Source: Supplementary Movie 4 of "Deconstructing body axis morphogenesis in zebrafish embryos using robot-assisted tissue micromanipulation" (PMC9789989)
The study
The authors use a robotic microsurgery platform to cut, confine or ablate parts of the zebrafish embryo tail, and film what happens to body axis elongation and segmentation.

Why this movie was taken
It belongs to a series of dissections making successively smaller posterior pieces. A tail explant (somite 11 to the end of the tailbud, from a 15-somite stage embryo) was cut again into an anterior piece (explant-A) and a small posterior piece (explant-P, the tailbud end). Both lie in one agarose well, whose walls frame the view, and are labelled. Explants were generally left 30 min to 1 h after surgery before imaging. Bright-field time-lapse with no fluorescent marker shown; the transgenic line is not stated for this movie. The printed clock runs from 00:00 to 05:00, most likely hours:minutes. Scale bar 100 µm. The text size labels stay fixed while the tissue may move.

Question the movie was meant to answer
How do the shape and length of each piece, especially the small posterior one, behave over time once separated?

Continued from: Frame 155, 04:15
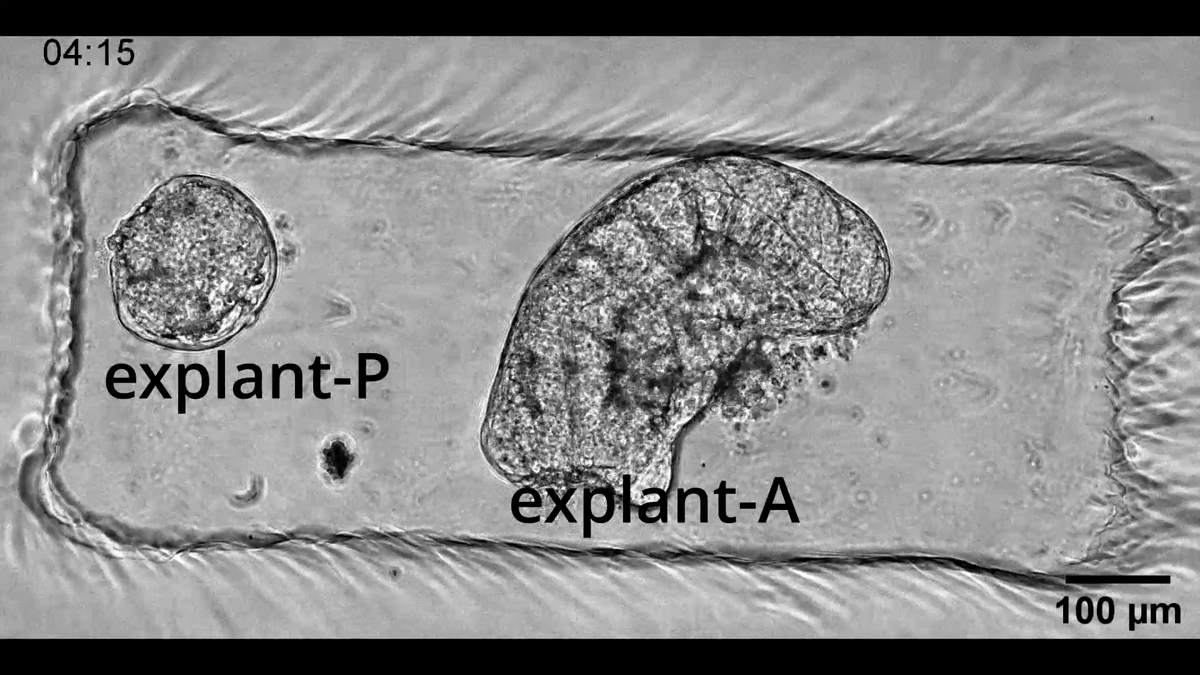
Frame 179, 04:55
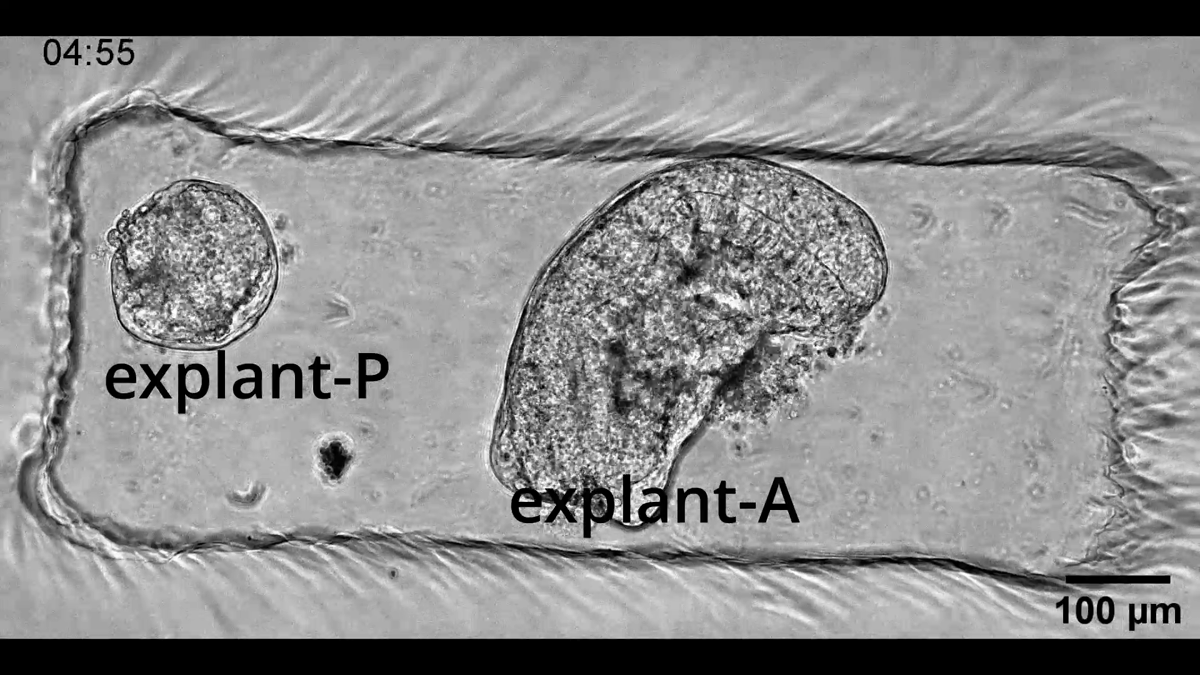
Explant-A keeps remodelling its concave side without clear axial growth. The translucent flap beside the posterior cut reaches roughly 15–20 µm farther out and continues as a thin, clear-edged band along the concave margin, which straightens toward the dark core. In an undivided tail explant the ventral fin fold forms just such a band between yolk and tail, so fin-fold tissue is the likeliest reading. The opposite corner of the same arm draws in by about 10 µm, so the arm is tilting or being reshaped as much as extending, and the anterior end hardly moves.

No new somite boundary is convincing. Several furrows blur by 04:55, more likely from a roll or focus change than from loss of somites. In the anterior arm, short, closely spaced cross-lines lie on the inner side of the long interface. They match the stacked notochord cells seen in the anterior part of the undivided explant, so the notochord is probably maturing here without its tailbud source. A bright slit opens in the core from about 04:45, possibly a fluid space.

Explant-P still has a few rounded cells protruding at one edge, probably being shed, and its core draws away from the outer layer on the far side, leaving a clear crescent. It remains a ball about 160 µm across. Over nearly five hours, the isolated tailbud end has not visibly elongated or segmented.

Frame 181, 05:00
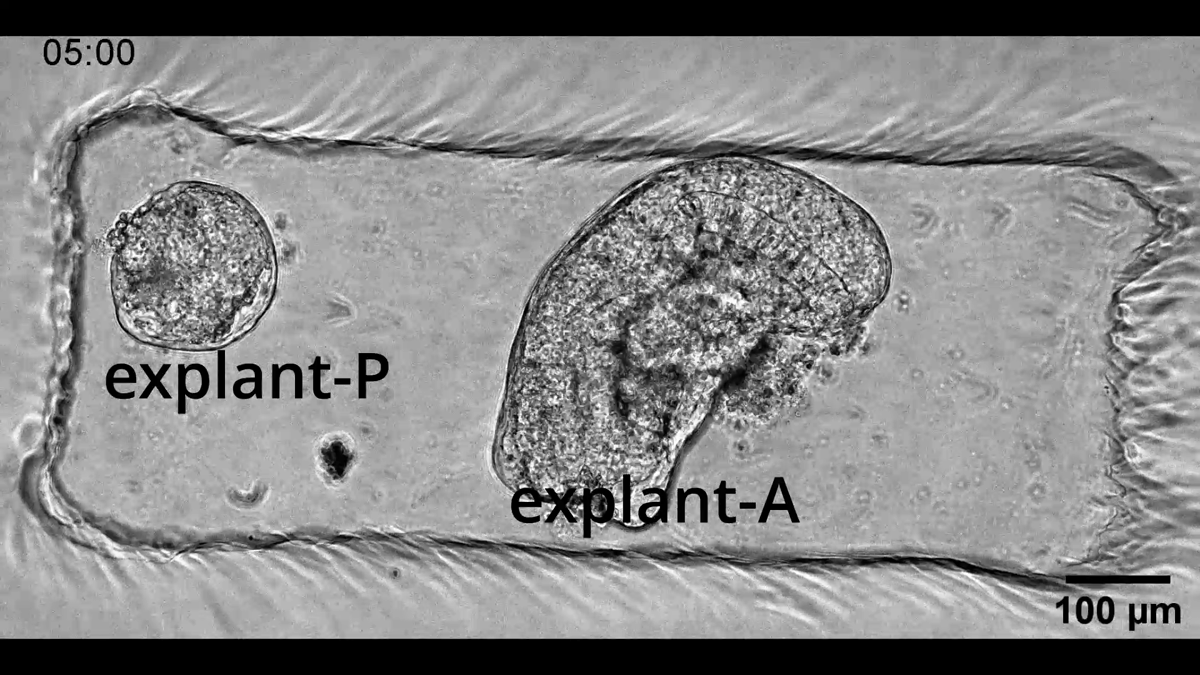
Explant-A changes little in these last five minutes. The whole piece shifts by about 3 µm, and no new somite boundary appears. The short cross-lines beside the long interface in the anterior arm persist and look slightly clearer, spaced less than about 10 µm apart. That is far too close for somites but fits stacked notochord cells. The bright slit in the core dims and narrows, so it was probably a gap seen through a changing focal plane rather than a growing fluid space. The smooth band along the concave margin of the posterior arm holds, and loose cells remain beside the core.

Explant-P ends as it began, an unsegmented ball about 160 µm across, now with a clear crescent under its outer layer and a few cells at its edge. Tailbud progenitors may survive inside, but without anterior tissue they produce no visible directional extension. Rounding by surface tension, a closed epidermis or too little organised axial tissue could each explain this; the movie cannot separate them. Explant-A, by contrast, kept its axial organisation and probably added two somite boundaries after the cut, with little clear elongation.

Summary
In zebrafish, tailbud progenitors supply the lengthening axis, while presomitic mesoderm already laid down is divided into somites by the segmentation clock. This movie separates those parts. Explant-A, cut off from the tailbud end, kept its axial organisation. Long internal boundaries and flank notches appeared by 00:20, with blocks about 50–65 µm long, probably mostly somites present before the cut. A new furrow followed on the posterior side at about 00:55–01:10. The next, shallower and only about 35 µm farther on, did not set off a block until about 02:45 and then persisted. Segmentation therefore probably continued from presomitic mesoderm present at the cut, but slowly and with a shorter block, although rolling may have affected what was visible. From about 02:35 a translucent lobe grew on the concave side beside the posterior cut and became a tapered flap, placed like the ventral fin fold of an undivided tail explant. End-to-end length stayed near 410–440 µm. Explant-P, the tailbud end, remained an unsegmented ball. Its outer layer, probably epidermis, lifted from the core, but no long axis emerged by 05:00.

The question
The movie answers this clearly for explant-P's outline: it is round at 00:00, about 160 µm across, and remains so at 01:10, 02:15, 03:35 and 05:00, with its long and short axes differing by about a tenth at most. Over five hours it neither elongates nor visibly segments, whereas an undivided tail explant filmed in the same study lengthens strongly in the same time. For explant-A the answer is partial. It stays bent and shows little net lengthening, a few per cent end to end; the outgrowth at 03:35–05:00 is mainly the flap with some unbending, and rotation and curvature make axial length hard to measure. The movie does not show why explant-P fails to elongate. Surgical damage, small size, surface tension or missing axial tissue remain possible, and this is one sample.

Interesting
First, explant-A appears to add two boundaries, the second late and close to the first. Other tailbud-less zebrafish explants also make shorter somites (PMC6063364). I am confident in the first, moderately so in the second, and less so in its timing. A her1 or her7 clock reporter, with tbx6 and membrane labels in three dimensions, would test whether the clock slowed or the presomitic mesoderm ran short.

Second, the posterior lobe becomes a thin, clear-edged flap (03:35–05:00) where the ventral fin fold should form, suggesting that fin-fold formation does not need the tailbud end to be attached. The shape change is clear, its identity probable. Epidermal and basal-lamina markers would identify it, and myosin inhibition would test whether wound contraction contributes.

Third, explant-P's outer layer lifts off its core and stays lifted (clear from 01:50 onward, widest at 04:55), much like the rim around an intact tail tip. The tailbud end may start to form fin fold, with fluid beneath a sealed epidermis whose tension could hold the ball round. The layer is clear, the mechanics speculative. Fluorescent dextran would trace the fluid; opening the epidermis by laser would test the constraint, and sox2/tbxta imaging whether progenitors persist.

